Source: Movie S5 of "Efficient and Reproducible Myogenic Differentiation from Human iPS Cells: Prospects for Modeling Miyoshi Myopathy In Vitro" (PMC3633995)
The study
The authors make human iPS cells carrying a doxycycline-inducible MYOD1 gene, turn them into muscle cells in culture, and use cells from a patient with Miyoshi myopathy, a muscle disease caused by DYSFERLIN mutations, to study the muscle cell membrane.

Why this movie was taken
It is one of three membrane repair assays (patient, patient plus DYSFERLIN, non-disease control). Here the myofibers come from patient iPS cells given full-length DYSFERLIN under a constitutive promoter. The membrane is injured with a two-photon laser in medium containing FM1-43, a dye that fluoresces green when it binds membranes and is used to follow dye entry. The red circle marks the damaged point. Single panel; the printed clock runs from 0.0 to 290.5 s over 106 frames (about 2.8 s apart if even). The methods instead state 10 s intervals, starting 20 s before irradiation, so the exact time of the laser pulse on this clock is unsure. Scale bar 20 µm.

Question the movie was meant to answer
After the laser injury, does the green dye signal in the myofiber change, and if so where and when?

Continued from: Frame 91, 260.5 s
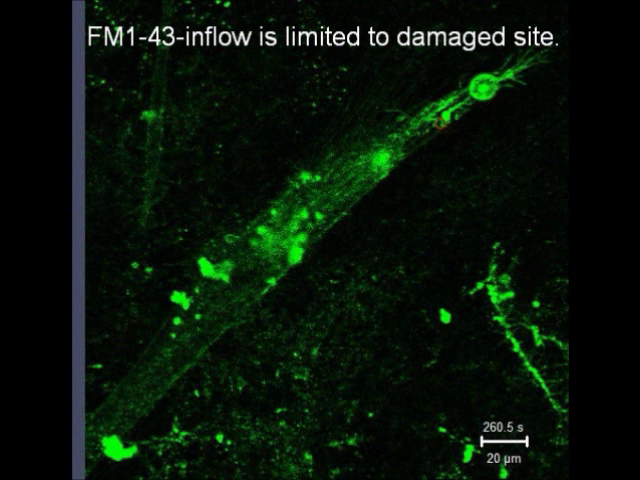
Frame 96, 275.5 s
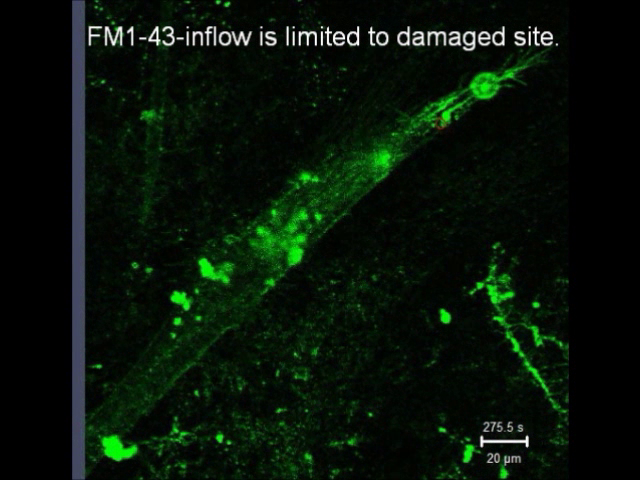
The myofiber still confines FM1-43 to its wounded end about four and a half minutes after the first detectable injury. The brightening raised at 260.5 s has partly eased: the body-side patch is about a tenth dimmer in the same place, and the lengthwise streaks beyond it have softened, though both remain brighter than at 230.5 s. The fiber's far end has stayed bright as well, so the late rise is fiber-wide and still looks more like focus than inflow from the wound. The easing weakens the slow-inflow reading only a little, and bleaching could mask a trickle, so a closed or very small opening is favoured, not proven.

Between target and ring-like body, the strands look straighter and more parallel, probably slack membrane shifting slightly or another layer in view, as before. The ring-like body sits about 1 µm further tipward, so its slow creep has not quite ended, and its clear ring has partly filled. The round body stays beside the target without growing into a visible patch, and the curled thread has largely vanished, consistent with passing through focus.

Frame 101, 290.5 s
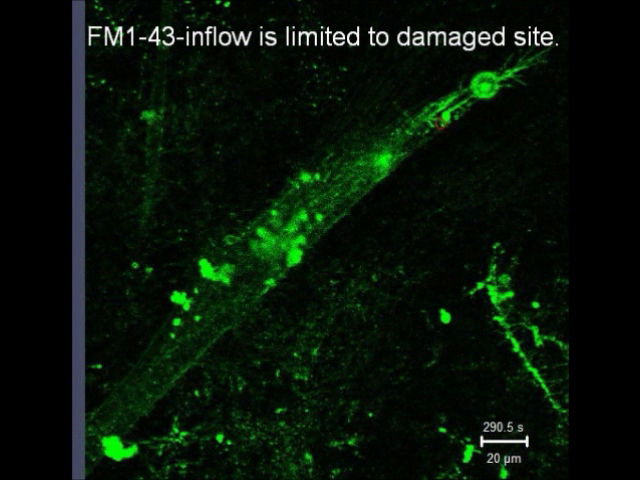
The myofiber ends the recording with FM1-43 still confined to its wounded end, nearly five minutes after the first detectable injury. The body-side patch is slightly more diffuse but still centred about 30 µm from the wound. The lengthwise streaks beyond it are a little clearer again, though the older clusters' outlines have changed too, so the 275.5 s fading was probably one swing of a focus fluctuation.

The tip has essentially settled: over this step the ring-like body has stayed put with its clear ring showing again, and the round body beside the target has not grown into a visible patch.

Overall, dye rose quickly near the wound and most of it had entered by about 35 s on the clock. The front crept a few micrometres more, reached about 37 µm from the wound by 50–65 s, and then held. A closed or very small opening best explains this, but membrane trapping remains possible, and crediting dysferlin requires comparison with uncorrected patient fibers.

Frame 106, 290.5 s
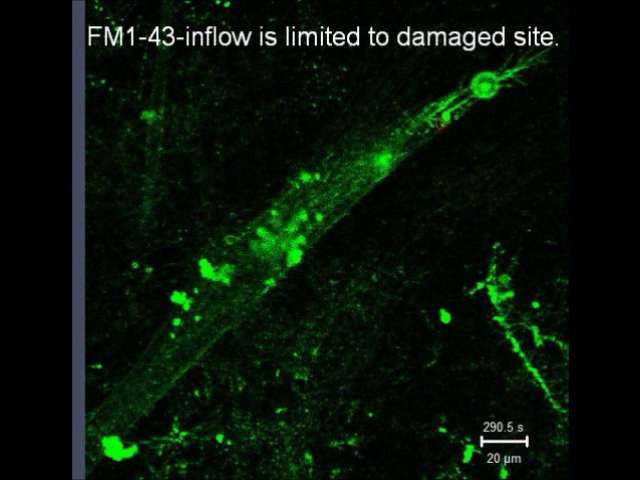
The myofiber shows no further response here: the clock stays at 290.5 s, and its wounded end, body-side patch and older clusters are unchanged. This is the last image being held, so no biological time has passed and the stillness adds no evidence for a stable seal.

The authors' caption says FM1-43 inflow is limited to the damaged site. That matches the dye front, which reached about 37 µm from the wound by 50–65 s on the clock and did not clearly advance afterward. Limited spread is what a resealed sarcolemma should give, because dye can label only the membranes it reaches before the hole closes. It does not show closure directly, since nearby membranes could trap a slow inflow and no repair patch was resolved. The companion movies point the same way: in the uncorrected patient fiber the brightly labelled area more than doubles after 24 s and is still growing at the end, while in the non-disease fiber the label stays close to the target and fades after 9 s. That supports a dysferlin effect, but each condition is one fiber with its own wound.

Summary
A myofiber's sarcolemma keeps out calcium and FM1-43. A tear admits both, and the dye brightens on internal membranes until entry stops. In other muscle preparations, dysferlin helps calcium-triggered membrane repair, and healthy human myotubes stop taking up dye about 80 s after laser wounding (PMC7409186). This patient-derived fiber carries restored DYSFERLIN.

The fiber looked unbreached at 0.0 s. A faint focus appeared at the target by 5.5 s, and by 20.5 s FM1-43 labelled lengthwise strands toward the tip and about 30 µm toward the body. Summed signal in the wounded end rose only about 8% more by 35.5 s and then stayed level for about 100 s. The body-side edge reached about 37 µm by 50–65 s. The injured end meanwhile corded, a labelled tip swelling was drawn about 13 µm toward the wound by 35.5 s, and by 50.5 s the strands had separated beside the wound, probably through calcium-driven contraction and collapse. By 80.5 s the fragments formed loops. By 155.5 s the tip-side oval, probably the same swelling, had rounded into a ring-like body, which moved about 8 µm back toward the tip, mostly by 230 s. Later brightness changes mostly tracked focus. A closed or very small opening fits best, but local dye trapping remains possible.

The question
Yes: FM1-43 signal rose at the target by 5.5 s and along the wounded end by 20.5 s. On the body side it formed a patch centred about 30 µm from the wound, with an edge near 37 µm by 50–65 s that did not clearly advance afterward. The fiber beyond showed only weak, fluctuating streaks, most evident late, so slight spread is not excluded. The movie answers where and when clearly, except that 15 s between images and focus shifts limit a measure of total uptake. It answers only partly whether the membrane resealed: no patch was resolved. It cannot by itself credit dysferlin. In the companion movies the uncorrected patient fiber kept loading to the end, while the non-disease fiber labelled only the immediate wound; this supports a partial rescue, with one fiber per condition.

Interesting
The ring-like body, roughly 10–12 µm across at 230.5 and 290.5 s, is nucleus-sized and has a labelled core. It could be a damaged myonucleus with a stained envelope, or a rounded-up swelling of the thin tip. The uncorrected fiber has a rimmed swelling before injury that rounds up in the same way and is pulled toward the wound, so this behaviour does not depend on dysferlin. Confidence in its identity is low; a live nuclear dye or lamin reporter would tell.

The nearest large clusters shifted roughly 3 µm toward the wound between 0.0 and 80.5 s, while outside debris and the fiber's far clusters moved about 1 µm or less. Contraction between them and the wound may have pulled the body along. Confidence is moderate, because focus changed too; test with z-stacks, calcium imaging and a myosin inhibitor.

Fine, splayed threads appeared at the tip, faint at 20.5 s and clear by 35.5 s, as the swelling was drawn away, and persisted. They are probably retraction fibers left at adhesions, or existing processes newly labelled. Confidence is moderate; imaging a membrane marker and an adhesion protein before and after injury would separate these.

